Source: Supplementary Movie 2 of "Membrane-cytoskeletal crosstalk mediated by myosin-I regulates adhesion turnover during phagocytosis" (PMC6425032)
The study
The authors ask what two small actin-based motors that can bind membrane, myosin 1e and myosin 1f, do when macrophages engulf antibody-coated targets. They image tagged proteins in a mouse macrophage line and compare primary macrophages from normal and knockout mice.

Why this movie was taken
It is part of the basic description of where the myosins are during engulfment; a companion movie shows myosin 1e. A live RAW264.7 macrophage, with no knockout or drug treatment mentioned, expresses mScarlet-myo1f and Lifeact-EGFP (labels F-actin) and is given an 8 µm latex bead coated with mouse IgG. No marker is listed for the bead. Three panels, top to bottom: Myo1f (grey), F-actin (grey), Merge (myo1f magenta, F-actin green). The printed clock (minutes:seconds) runs from 00:00 to 04:45 over 20 frames, which would be about 15 s per frame if evenly spaced. Scale bar 5 µm. The microscope used for this movie is not stated.

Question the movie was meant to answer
Where is myo1f relative to F-actin while a macrophage engulfs an IgG-coated bead, and does this change over time?

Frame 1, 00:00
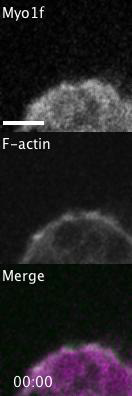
The macrophage is at rest at its cortex, before any visible phagocytic cup. In other work, IgG on a target clusters Fcγ receptors, and their Syk and PI3K signalling drives Arp2/3 to build branched actin. That actin pushes a collar of membrane up and around the target, while actin at the cup base later disassembles so that the phagosome can close and move inward. Myosin 1f is a single-headed motor whose head binds actin and whose tail binds acidic phospholipids, so it could couple the advancing membrane to the filaments beneath it. The movie asks where along that cup it sits, and whether it travels with the actin.

Here Lifeact marks a thin, slightly uneven cortical shell with a few brighter patches, probably small ruffles or folds, over a dim interior. Myo1f is distributed differently: much of it fills the cytoplasm, with only modest enrichment in patches along the same edge, so most of it is probably not yet bound to cortical actin. The bead carries no listed marker and cannot be seen; it may lie in the dark space beyond the cell. The shallow dip between two bumps at the cell's top could be early contact or ordinary surface ruffling.

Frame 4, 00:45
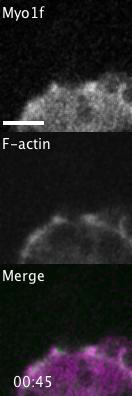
The macrophage is probably starting a phagocytic cup at the dip between the two bumps. F-actin marks both bumps, about 3 µm apart until 00:30 and 4 µm by 00:45; only the bump nearer the cell's middle, brightest at 00:30, briefly exceeds the ordinary flank cortex. Between them the cortex loses over half its F-actin while the flank cortex holds steady, so filaments already there were lost or shifted toward the rim. In section, that fits a ring of assembling actin around the contact with an 8 µm bead, so early contact now looks likelier than ordinary ruffling. On IgG beads of this size, other macrophages first build actin at the contact and then clear it from the base (PMC4634337); here no build-up is seen before the loss.

Myo1f gathers at the same two sites, strongly at the bump nearer the cell's middle by 00:15 and weakly at the other by 00:45. It therefore concentrates near the rising actin, while much of it remains cytoplasmic.

Farther along the cell, a myo1f-containing protrusion with dark hollows rises outside the actin arc and has little F-actin of its own, except for a strand near its far side. It could be a bleb or a folding ruffle.

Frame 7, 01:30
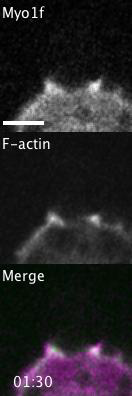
The macrophage has turned the tentative dip into a shallow phagocytic cup, its rim advancing outward and sideways along the unseen bead. The two F-actin sites sharpen into wedges and separate from about 4 to 5 µm, with tips roughly 1 µm above the base, a geometry expected for early wrapping of an 8 µm sphere. F-actin stays sparse across the base, while the wedge nearer the cell's flank slopes inward along the bead-facing side. Branched assembly is therefore probably strongest at the advancing edge, where new receptors meet IgG.

Myo1f builds up with actin at both rims and, by 01:30, reaches slightly past the densest F-actin into the pointed tips. The offsets point outward on opposite sides, so a simple channel shift is unlikely. This would suit a motor linking tip membrane to growing filaments, though the movie shows only position.

The neighbouring protrusion shrinks by 01:00, leaves an actin-containing strand at 01:15, then largely disappears; bleb retraction or ruffle collapse both remain possible.

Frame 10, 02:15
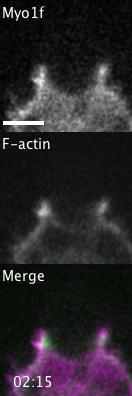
The macrophage has extended its shallow cup into two thin arms that now reach about halfway around the bead. The F-actin rims separate from about 5 to 7.5 µm while tip-to-base depth rises from just over 1 to about 3.5 µm, close to the equator expected for an 8 µm sphere. At first the rims mainly spread sideways; between 02:00 and 02:15 they turn upright and lengthen abruptly. The base also recedes somewhat, so the bead may be settling into the cell as the arms climb.

F-actin stays concentrated in the arms, with only faint strands toward the base, so assembly probably keeps moving onto new IgG contacts. Its peaks brighten to 01:45 and then dim as the arms lengthen, perhaps because filaments spread over a longer arm. Myo1f advances with it and caps both tips, about 0.4 µm ahead of the bulk of the F-actin. In the flank arm, myo1f also lies on the outer side, including a small spur, but about half of that sideways offset appears between the channels in protrusions away from the bead and so is probably alignment. The lead at the tips has no such counterpart, and suggests that myo1f favours leading membrane. At the base, myo1f does not rise above its cytoplasmic level.

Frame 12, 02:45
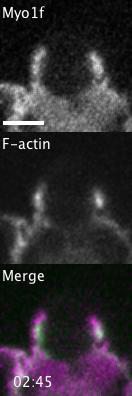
The macrophage has carried its cup past the bead's equator and is starting to narrow its mouth. The arms lengthen from about 3.5 to nearly 6 µm above a base that barely moves, so this gain comes from arm growth rather than the bead sinking in. Until 02:30 they climb almost parallel, the flank arm ahead; by 02:45 both tips bend inward, and their separation falls from about 7.5 to 6 µm.

F-actin's brightest zone climbs nearly 2 µm in the flank arm but little over 0.5 µm in the other, leaving dim stretches below, as expected if filaments turn over behind a moving assembly zone. Myo1f runs along both arms and extends to the curved tips, about 2 µm beyond peak F-actin. Dimmer F-actin fills much of that interval, and its own front trails the myo1f front by only about 0.7 to 1 µm. Myo1f is therefore well placed at leading membrane, probably over sparser, newer filaments rather than without actin. The base stays poor in F-actin, without myo1f enrichment.

A second protrusion beside the flank arm grows into a shelf containing both markers, more like a ruffle than a fresh bleb.

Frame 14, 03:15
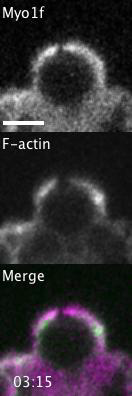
The macrophage has nearly closed its cup: the two arms follow the bead's upper curve until only about 0.6 µm separates their tips in this section. The mouth narrows from roughly 6 to 3.5 µm by 03:00, with both arms advancing similarly; the arm nearer the cell's middle then supplies most of the remaining closure. The base recedes by about 1 µm, so the bead is probably also settling inward.

Myo1f becomes strongest toward the converging tips, brightening there by about a third in the flank arm while the lower part of that arm dims. In the middle arm, peak F-actin stays at the bead's shoulder, leaving the myo1f front almost 5 µm ahead of that peak. Dimmer F-actin nevertheless tapers along most of this stretch, and its detectable front is only 1 to 1.5 µm behind. The brightest actin therefore need not mark the site of fastest extension; sparser new filaments, or membrane added by exocytosis, could carry this front. In the flank arm, F-actin nearly reaches the tip. Myo1f is well placed to help closure, but membrane fusion is not visible yet.

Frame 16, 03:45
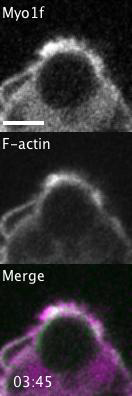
The macrophage has closed the mouth of its cup in this section and is now drawing its cell body up around the bead. The last gap between the arms is gone by 03:30, leaving a continuous roof of F-actin and myo1f. This could be tip contact, overlap or membrane fusion; the markers cannot show whether the phagosome has sealed.

F-actin, which only tapered thinly into the middle arm's tip, rises abruptly, by threefold or more around the meeting point, while myo1f there changes little. Filament assembly probably catches up with the motor as the arms meet. Within the roof, F-actin is strongest on the bead-facing side and myo1f outside it. By 03:45 both concentrate on the flank-side shoulder, where myo1f extends beyond F-actin as a blunt knob, perhaps surplus membrane from the joined arms. The bead's base still gains neither marker.

The flank cortex raises a thin sheet carrying both markers over a dark space. Cytoplasmic myo1f would fill a bleb, so this is more likely a ruffle enclosing medium.

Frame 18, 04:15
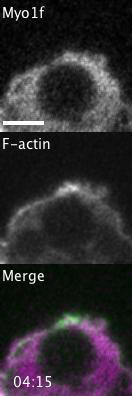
The macrophage is now taking the bead into its body and reorganising the machinery that built the cup. From 03:45 to 04:15 the bead sinks by about 1.5 µm and the roof lowers with it, while cytoplasm rises and widens on both sides, so the mound flattens. Cortical tension, pulling from within or a push from the roof actin could do this; in other RAW cells an actin cap over the enclosed bead has been proposed to push it inward (PMC13142426).

Myo1f leaves the roof in steps. The flank-side knob is gone by 04:00, with myo1f spread over the crown; by 04:15 it fades there to little above cytoplasmic level, lingering on the slope toward the cell's middle. Cytoplasmic signal persists, so bleaching alone is unlikely. F-actin first dims and spreads over the crown by 04:00, then brightens again at 04:15 in a smaller, compact patch relatively poor in myo1f. That is gathering or local renewed assembly within an overall loss, and F-actin alone does not retain the motor there. Loss of its membrane lipids is one possible cause.

The flank sheet, rich in both markers at 04:00, dims as cytoplasm largely fills the space beneath it, suggesting the ruffle collapsed back. Sealing remains unproven.

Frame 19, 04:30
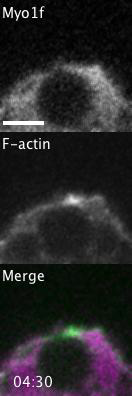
The macrophage keeps settling the bead into its body while the last cup actin condenses at the crown. The roof drops by about 1.5 µm and the bead by about 1 µm, yet the outermost cortex at the foot of the mound hardly lowers, so the cell is flattening rather than simply drifting. Because the roof descends faster than the bead, the layer between them thins instead of filling with cytoplasm.

F-actin shrinks from a patch roughly 4 µm wide to one of about 2.5 µm at the crown, equally bright and continuous with a thinner cortex on either side. This fits disassembly from the edges inward, leaving filaments near where the arms met, perhaps because assembly persists there or turnover is slower. On large IgG beads, other work found actin lasting only at the scission site once phagosomes had sealed (PMC4634337). Myo1f is now weak at that spot, which agrees with remaining filaments alone not holding it, although the thin layer also holds little cytoplasm. Its brightest signal fills the shoulder toward the cell's middle broadly, under a weaker actin rim, more like a thick wedge of cytoplasm than renewed membrane recruitment. Sealing still cannot be judged.

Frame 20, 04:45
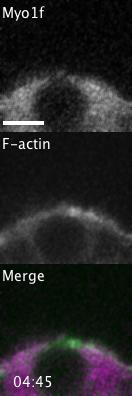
The macrophage smooths its surface over the bead and continues to dismantle the closure-site actin. The shoulder toward the cell's middle sinks by about 2 µm and the crown by just over 1 µm, while the flank-side slope drops only about 0.5 µm and the cortex at the mound's foot stays level or rises slightly. Cytoplasm is therefore probably being redistributed under cortical tension. The bead descends no more than the crown, so it remains just beneath the surface.

F-actin at the crown dims by nearly a third and splits into two patches about 2 µm apart along a thin cortex, one at the crown and one on the slope toward the cell's middle. Total bright actin falls, as expected if disassembly now outpaces assembly. No strong actin coat surrounds the bead. Myo1f is faint over the crown, where the layer is thin, and fills the cytoplasm beside the bead, supporting the earlier reading of the shoulder signal as cytoplasm.

Across the movie, myo1f gathers with actin at the cup rim, leads peak F-actin at the extending tips, then disperses before the last crown actin. Its position suits a role in extension or closure, but the movie does not test that role or show sealing.

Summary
When a macrophage engulfs an IgG-coated target, Fcγ receptor signalling is known to drive branched actin assembly, which pushes membrane around the target. Myo1f, which can bind both actin and membrane, could link the two. Here the cell starts with a thin actin cortex and largely cytoplasmic myo1f (00:00). Both markers gather at two rim sites by 00:45, while the cortex between them loses F-actin, and form a shallow cup by 01:30. The arms reach about halfway around the bead by 02:15, bend inward by 02:45 and nearly meet at 03:15, with myo1f reaching the tips ahead of the brightest F-actin. By 03:30 the mouth has closed in this section and F-actin rises sharply across the roof. The cell then draws the bead in and flattens over it. Myo1f falls to near cytoplasmic level over the crown by 04:15, while F-actin, dimmer at 04:00, condenses into a bright crown patch that shrinks and splits by 04:45. Membrane sealing cannot be seen.

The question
Myo1f joins F-actin at the cup rim, but the two distributions only partly overlap, and their relation changes. Early, they coincide, with myo1f slightly beyond actin at the tips (01:30). During extension, myo1f runs along the arms and leads peak F-actin, most clearly at 03:15, although the dim front of the F-actin trails by only about 0.3 to 1.5 µm. After closure myo1f leaves the crown first, so the remaining actin is poor in myo1f (04:15, 04:45). Neither marker is strongly enriched at the base. The movie answers position and timing clearly for this cell, but only partly in general: it shows one cell in one section, overexpressed protein and no cytosolic volume marker. It does not test function.

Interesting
1. Around 03:15, one arm's tip is rich in myo1f almost 5 µm beyond peak F-actin, with dimmer F-actin tapering to within 1 to 1.5 µm of the tip. Myo1f may bind tip membrane or these sparse, probably new filaments. The offset from the peak is clear; the cause is uncertain. Tail-lipid-binding and motor mutants, imaged with a cytosolic volume marker and simultaneous capture, would test this.

2. Myo1f disperses while crown actin remains and even brightens locally (04:15–04:45). Loss of a membrane lipid could release it. I am fairly confident of the order, but not the cause. Imaging myo1f with PI(4,5)P2 and PI(3,4,5)P3 sensors, then depleting each lipid acutely, would test it; a sealing assay with a membrane-impermeant dye would show whether release follows fission from the surface.

3. The cortex under the bead loses over half its F-actin by 00:45, before the cup has any depth. In other work, actin first builds up at the contact and is then cleared from the base under PI3K control (PMC4634337), and the companion myo1e movie shows a young cup rich in actin at its base. Filaments here may have been cleared without a build-up, or the build-up may have been missed in this section. Faster volumetric imaging from first contact, with an Arp2/3 marker and PI3K inhibition, could distinguish these.

